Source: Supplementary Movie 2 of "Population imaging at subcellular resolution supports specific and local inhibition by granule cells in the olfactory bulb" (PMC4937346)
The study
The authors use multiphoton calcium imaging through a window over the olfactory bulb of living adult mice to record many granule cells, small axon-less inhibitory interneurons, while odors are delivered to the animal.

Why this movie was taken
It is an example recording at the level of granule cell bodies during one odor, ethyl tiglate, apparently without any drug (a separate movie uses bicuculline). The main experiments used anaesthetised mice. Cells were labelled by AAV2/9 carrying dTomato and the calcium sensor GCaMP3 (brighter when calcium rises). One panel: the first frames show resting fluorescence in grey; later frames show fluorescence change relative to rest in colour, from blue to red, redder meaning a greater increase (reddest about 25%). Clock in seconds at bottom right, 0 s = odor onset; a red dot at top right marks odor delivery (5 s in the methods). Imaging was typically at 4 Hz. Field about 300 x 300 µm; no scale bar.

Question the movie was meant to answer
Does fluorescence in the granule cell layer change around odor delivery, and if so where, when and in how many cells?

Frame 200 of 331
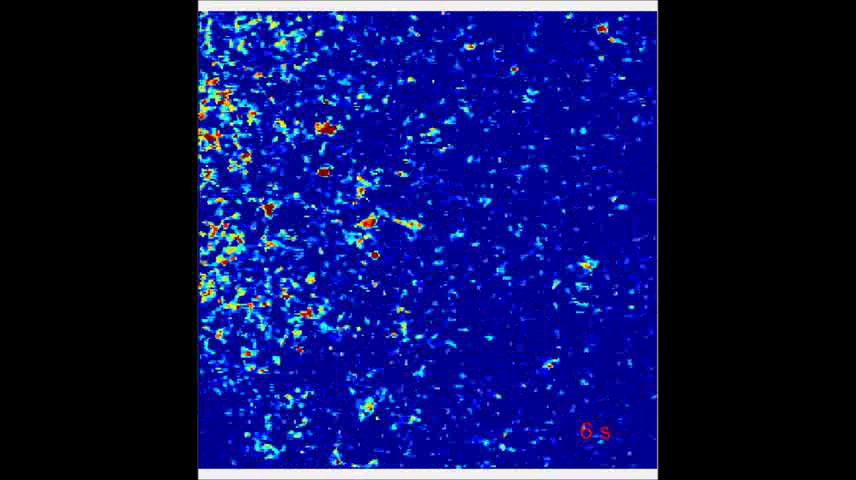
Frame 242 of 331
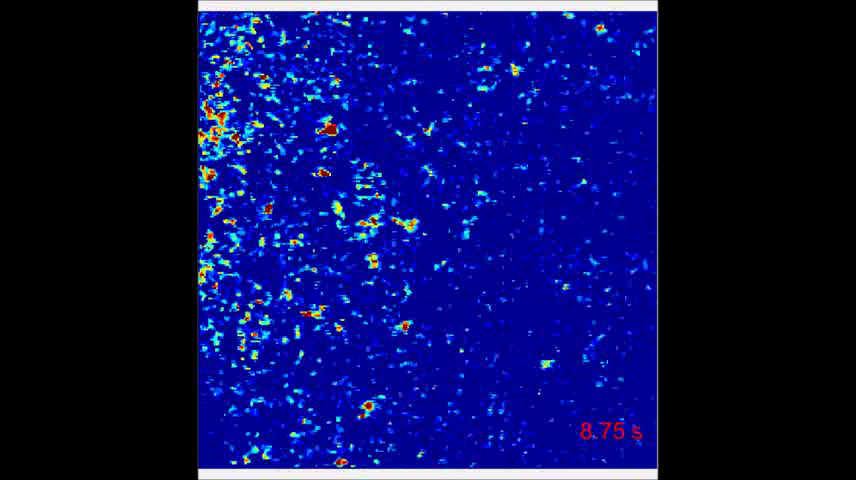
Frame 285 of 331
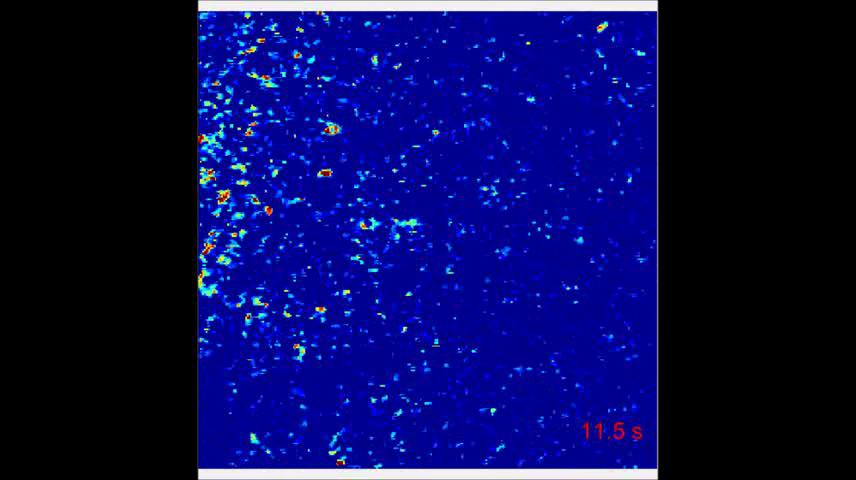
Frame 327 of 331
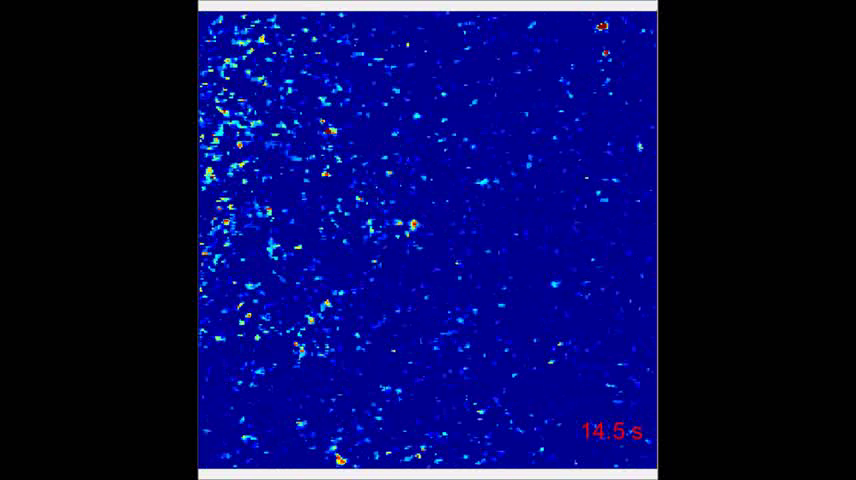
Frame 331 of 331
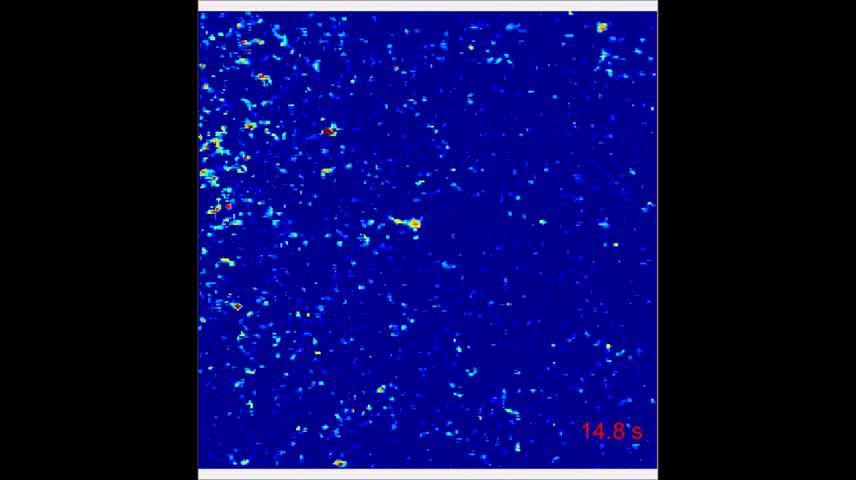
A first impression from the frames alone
Some granule cell somata keep raised calcium for nearly 10 s after a 5 s odor. Seen: three soma-sized sites that were near the top of the scale during odor stay there after the odor mark disappears (absent at 5.25 s). All three recur through 8.75 s, and the uppermost is still raised at 14.8 s. Diffuse flank signal falls over the same period. Known: GCaMP3 decay is far shorter than this. Inference: calcium is being renewed by lingering odor, mitral/tufted afterdischarge, cortical feedback or slow intrinsic depolarisation. If these cells spike, inhibition could outlast the stimulus. Slow drift at bright edges could contribute late, and clipping hides the true decay.

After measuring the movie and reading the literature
Some inhibitory smell neurons stay active after odor
In one recording, one of three named granule cells in the mouse olfactory bulb kept raised calcium for nearly 10 seconds after a 5-second odor and the other two for about 5 seconds, a behaviour the source paper already states and plots.

What cannot be tested comes first. The movie shows no red channel, blank trial, repeat trial or odor-clearance trace, so neither the cause of persistence nor a stable 'persistent cell' can be established. The one cross-movie test available came out negative.

Granule cells are inhibitory interneurons driven by mitral and tufted cells. The first reader noticed three cell bodies that stay bright after a 5 s odor and proposed that their calcium is being renewed.

The observation holds, with a narrower count. All three of three outlast the odor by at least 4.5 s, but only one of three persists for nearly 10 s: the uppermost is at 0.85 of full scale during odor and 0.80 at 12-14.8 s, while the others fall to 0.21 and 0.32. The left flank falls to 0.18 of its odor level. Across the field, 8 of 90 responding peaks keep more than half their rise, including a neurite end, edge sites and a soma off the flank. Patches lie on their structures and rise after odor onset, which argues against drift.

Several measurements limit this. The uppermost soma is clipped in 62-86% of its pixels after odor, the late map correlates with resting brightness (r = 0.41), and some persistent sites are at the image edge.

Sensor decay alone is an unlikely cause, since frame means halve within 1.5-3.25 s of odor end in three movies; slow clearance in single cells remains possible. In the bicuculline movie 7 of 304 peaks persist, though some late sites flicker; in the dendrite movie 1 of 21 does so by ratio, and none has a strong late rise. Movies 2 and 3 overlap, but over 55 matched cells late activity does not correlate (rho 0.09), and the named somata could not be matched.

The mechanism is untested. In Fig 3B's first panel, ethyl tiglate by the odor numbering, several sensory-input glomeruli stay raised to the end of the record, so lingering input may contribute, though it does not alone explain why most cells decay. Mitral afterdischarge, cortical feedback and slow granule-cell depolarisation remain open, as do spiking and outlasting inhibition.

The finding is in print. The authors write that responses 'sustained beyond the odor presentation occur for different amplitudes' and name 'accumulating or sustained responses'. Fig 1B shows rows for this odor that stay bright to the end, and Fig 2B shows plateau traces. Only the pointing to cells in this movie is new.

Verdict: a real signal, over-read for two of three cells, already reported. Low interest.

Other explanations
Contributions can add up; all mechanisms are untested here.
1. Lingering vapour or sensory input (about 60% contributes, about 25% sole cause). For: prolonged glomeruli in Fig 3B and, at the highest allyl tiglate concentration, Fig S6A. Against as sole cause: most peaks in the same field decay, movie 4 decays. The authors' argument that delays differ between cells for one stimulus concerns onset, not offset. No clearance trace; miniPID was used for concentration.
2. Mitral/tufted afterdischarge or cortical feedback (about 30% contributes). For: AON-axon responses to some odors are prolonged (PMC4080262). Against: nothing measured here.
3. Intrinsic slow depolarisation of granule cells (about 25%). For: slice work by Egger 2008, seen only as a citation in PMC7704106. Against: no test here.
4. Drift or focal shift (about 5% for the three somata, more for edge sites). Against: onset follows odor, patches lie on somata, little gradient relation. For: dTomato not shown; sample-to-sample flicker in movie 3.
5. Slow indicator or calcium clearance in particular cells (about 15-20%). For: clipping hides the decay, one soma is saturated. Against: frame means fall faster.
6. Labelled cell that is not a granule cell (about 5-10%). Against: negligible mitral infection reported.

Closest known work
Nearest: PMC4937346, the source paper (opened). Same odor, cell type, indicator and sustained time course. What is left as new: only pointing to particular cells in Movie 2, and their values.
PMC13066794 (passages opened): odor information persists in mouse bulb glomeruli for tens of seconds; differs in not recording granule cells and in stressing ON/OFF anticorrelation.
PMC4080262 (passages opened): cortical (AON) feedback axons, prolonged responses to some odors; a possible drive, different cells.
PMC3610170 (passages opened): mitral/tufted calcium responses; offset effects tied to sniffing in awake mice.
PMC7704106 (passages opened): granule-cell asynchronous release up to about 500 ms in slices; far shorter.
PMC7581703 (opened, no matching passage): granule-cell photometry in awake mice; not single-cell.

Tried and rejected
- Drift: gradient correlation and patch overlays do not support it for the three somata, but no red channel can settle it.
- Repeated or spliced frames: even 0.25 s step every 3-4 file frames, no exact repeat between sampled steps; one minor extra change at frame 289.
- Same-cell test across movies 2 and 3: negative for 55 matched cells (late rho 0.09; odor-period rho 0.10, p 0.45, so even the odor response is not conserved under bicuculline), uninformative for the named somata.
- First late-site list included clock text at bottom right; masked afterwards.
- Movie 1 not opened: anatomical stack without time course.

